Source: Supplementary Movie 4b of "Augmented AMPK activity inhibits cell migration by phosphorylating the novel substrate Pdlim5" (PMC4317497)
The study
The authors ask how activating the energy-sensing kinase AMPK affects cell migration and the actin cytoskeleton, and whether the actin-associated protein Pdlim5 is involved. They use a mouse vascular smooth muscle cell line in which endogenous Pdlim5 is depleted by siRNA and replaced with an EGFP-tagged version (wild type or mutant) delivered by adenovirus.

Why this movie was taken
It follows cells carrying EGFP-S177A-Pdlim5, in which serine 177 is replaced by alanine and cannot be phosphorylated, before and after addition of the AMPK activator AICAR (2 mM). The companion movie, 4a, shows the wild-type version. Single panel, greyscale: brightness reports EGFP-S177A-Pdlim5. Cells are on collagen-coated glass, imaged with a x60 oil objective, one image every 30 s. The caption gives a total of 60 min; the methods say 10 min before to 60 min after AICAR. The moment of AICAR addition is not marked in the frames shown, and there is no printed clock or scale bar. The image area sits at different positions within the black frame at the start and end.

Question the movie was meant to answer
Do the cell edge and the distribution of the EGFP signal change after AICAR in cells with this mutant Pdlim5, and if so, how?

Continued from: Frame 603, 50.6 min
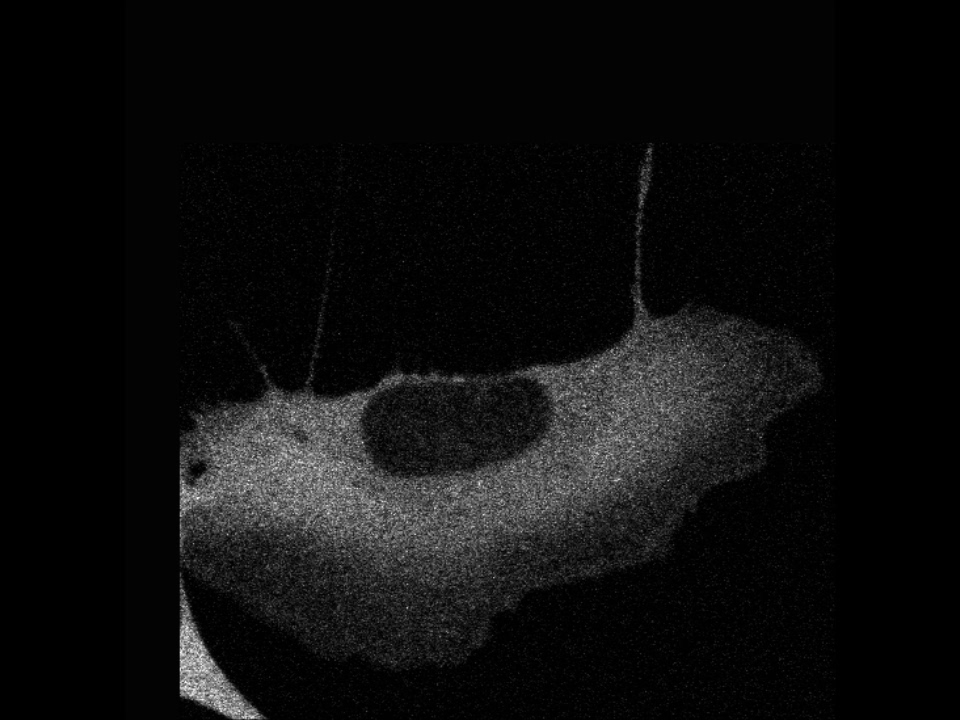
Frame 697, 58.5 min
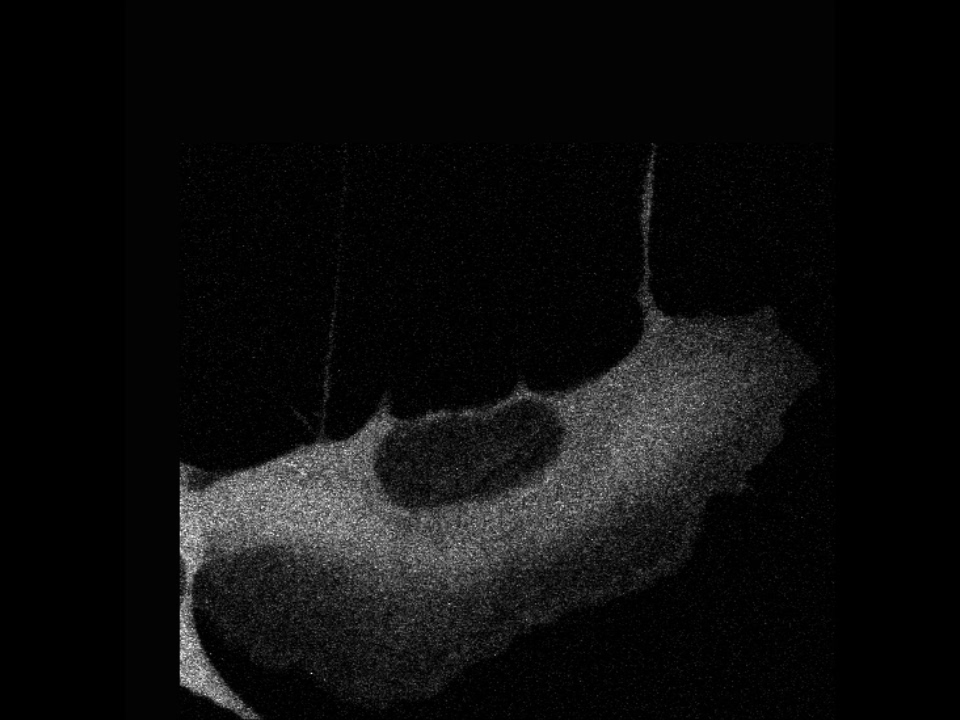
The cell restores its forward protrusion, so the slowdown near 49 min was temporary: the foremost lobe now gains somewhat more ground than the nucleus. Actin-driven protrusion probably resumes along much of the front, filling the notch beside the lobe into a nearly straight margin and extending the lamella along the neighbour. The tail-side tip stalls, while the margin behind it turns angular and concave, consistent with tension between adhesions.

The rear retracts fastest near the neighbour. Its ragged corner becomes a smooth arc by about 53 min, and the hole gives way to a dim, thin patch at the contact. The central strand and oblique fibre meet at one base by about 54.5 min; the fibre then fades to a stub, probably after its anchorage releases. Two new spikes persist behind the nucleus, marking fresh points of resistance.

EGFP-S177A-Pdlim5 stays diffuse, without clear new bundles or a rim. Exposure to AICAR by now could be as long as about 48 min, or only eight if it entered at the last pause; in neither case has migration stopped.

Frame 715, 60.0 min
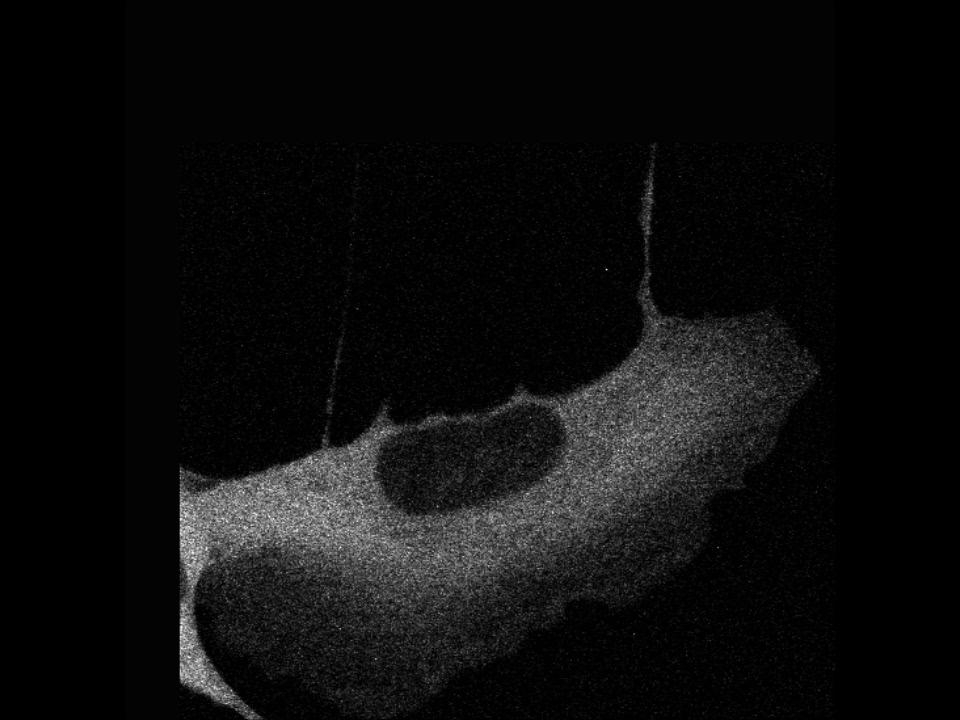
The cell is still migrating as the movie ends, with its front and nucleus both edging forward. The foremost lobe reaches the field limit and part of the margin beside it pushes out, leaving a small notch between them by 60 min, so actin-driven protrusion remains local and uneven. The tail-side tip stays put.

At the rear, the stub of the oblique fibre shortens and is absorbed by 60 min, which supports release of its far anchorage. The central strand, now alone at that base, tilts as its visible far part shifts toward the long tail, probably realigning under tension with its remaining attachment. The two spikes behind the nucleus persist.

EGFP-S177A-Pdlim5 ends mostly diffuse, as it began, and without the few streaks it showed at the start; no new stress fibres or lasting rim have formed. This cell shows no sustained arrest, but unmarked AICAR timing and a sample of one cell prevent attributing that to blocked S177 phosphorylation.

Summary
This vascular smooth muscle cell crawls with a broad, thin lamella ahead of a rear-positioned nucleus. Probably, actin assembly pushes the front while actomyosin tension draws the rear forward. Until about 9 min the front slightly outruns the nucleus, and the rear corners remain as tails. The foremost lobe then lags until about 19 min and recovers. The shorter tail is absorbed, while the longer one and the central strand stay attached, beyond the field, through 60 min. By 33.6 min the flank lies against a neighbour and later spreads along it. From then the nucleus travels about 30% slower. The front nearly stalls by 49 min, then protrudes again by 58.5 min. The oblique retraction fibre shortens after about 54.5 min and disappears by 60 min. EGFP-S177A-Pdlim5 is mostly cytoplasmic, excluded from the nucleus and dimmer in the lamella; its few early streaks fade within about 6 min. Field shifts at 13.1, 23.5, 33.6 and 50.6 min suggest four recording pauses, so elapsed time is uncertain. Abrupt changes in lamella brightness at 13.1, 23.5 and 50.6 min are probably refocusing.

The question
The movie answers this partly. The edge keeps remodelling, but no sustained loss of the lamella, arrest of migration or switch in polarity appears. The front's slowdown near 49 min is reversible and resembles the lag from 9 to 19 min. The slower nucleus after 33.6 min could reflect the drug or contact with the neighbour. EGFP-S177A-Pdlim5 stays diffuse, without a lasting rim or new stress fibres, except a short streak at the neighbour contact from 33.6 to about 49 min. In the companion wild-type movie the cell starts with bright Pdlim5 bundles; these brighten and lengthen over the first 30 to 45 min and the flanks draw in, although its front also keeps advancing. In related work metformin, another AMPK activator, reduced lamellipodia and enhanced stress fibres in wild-type Pdlim5 cells, and failed to slow S177A cells in wound closure (PMC8342753). This cell fits that pattern. One cell per construct, different starting bundles and unmarked addition keep the role of S177 unproven here.

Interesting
1. The cell spreads against its neighbour without visible recoil, and a hole between them gives way to a dim, thin patch by about 53 min. Contact repulsion may be weak, or adhesive junctions may form; overlap is also possible. Confidence is moderate for the lack of recoil and low for junctions. Cadherin and membrane imaging in three dimensions, across many collisions, would test this.

2. The central strand and long tail persist while their bases slide along the rear. The membrane and cortex may flow there, letting tethers shift toward lower tension while far adhesions hold. The sliding is clear, the mechanism a guess, since the far ends lie outside the field. Laser cutting of the strands, with paxillin and membrane markers, would test it.

3. The early EGFP-S177A-Pdlim5 streaks fade without lasting replacements, though the cell keeps migrating. They do not return when the lamella brightens again at 13.1 min, so focus alone is unlikely to explain it. Stress fibres may disassemble, or persist without the mutant. Confidence in the fading is fairly high. Co-imaging LifeAct and α-actinin beside wild-type Pdlim5 at matched expression would separate these.

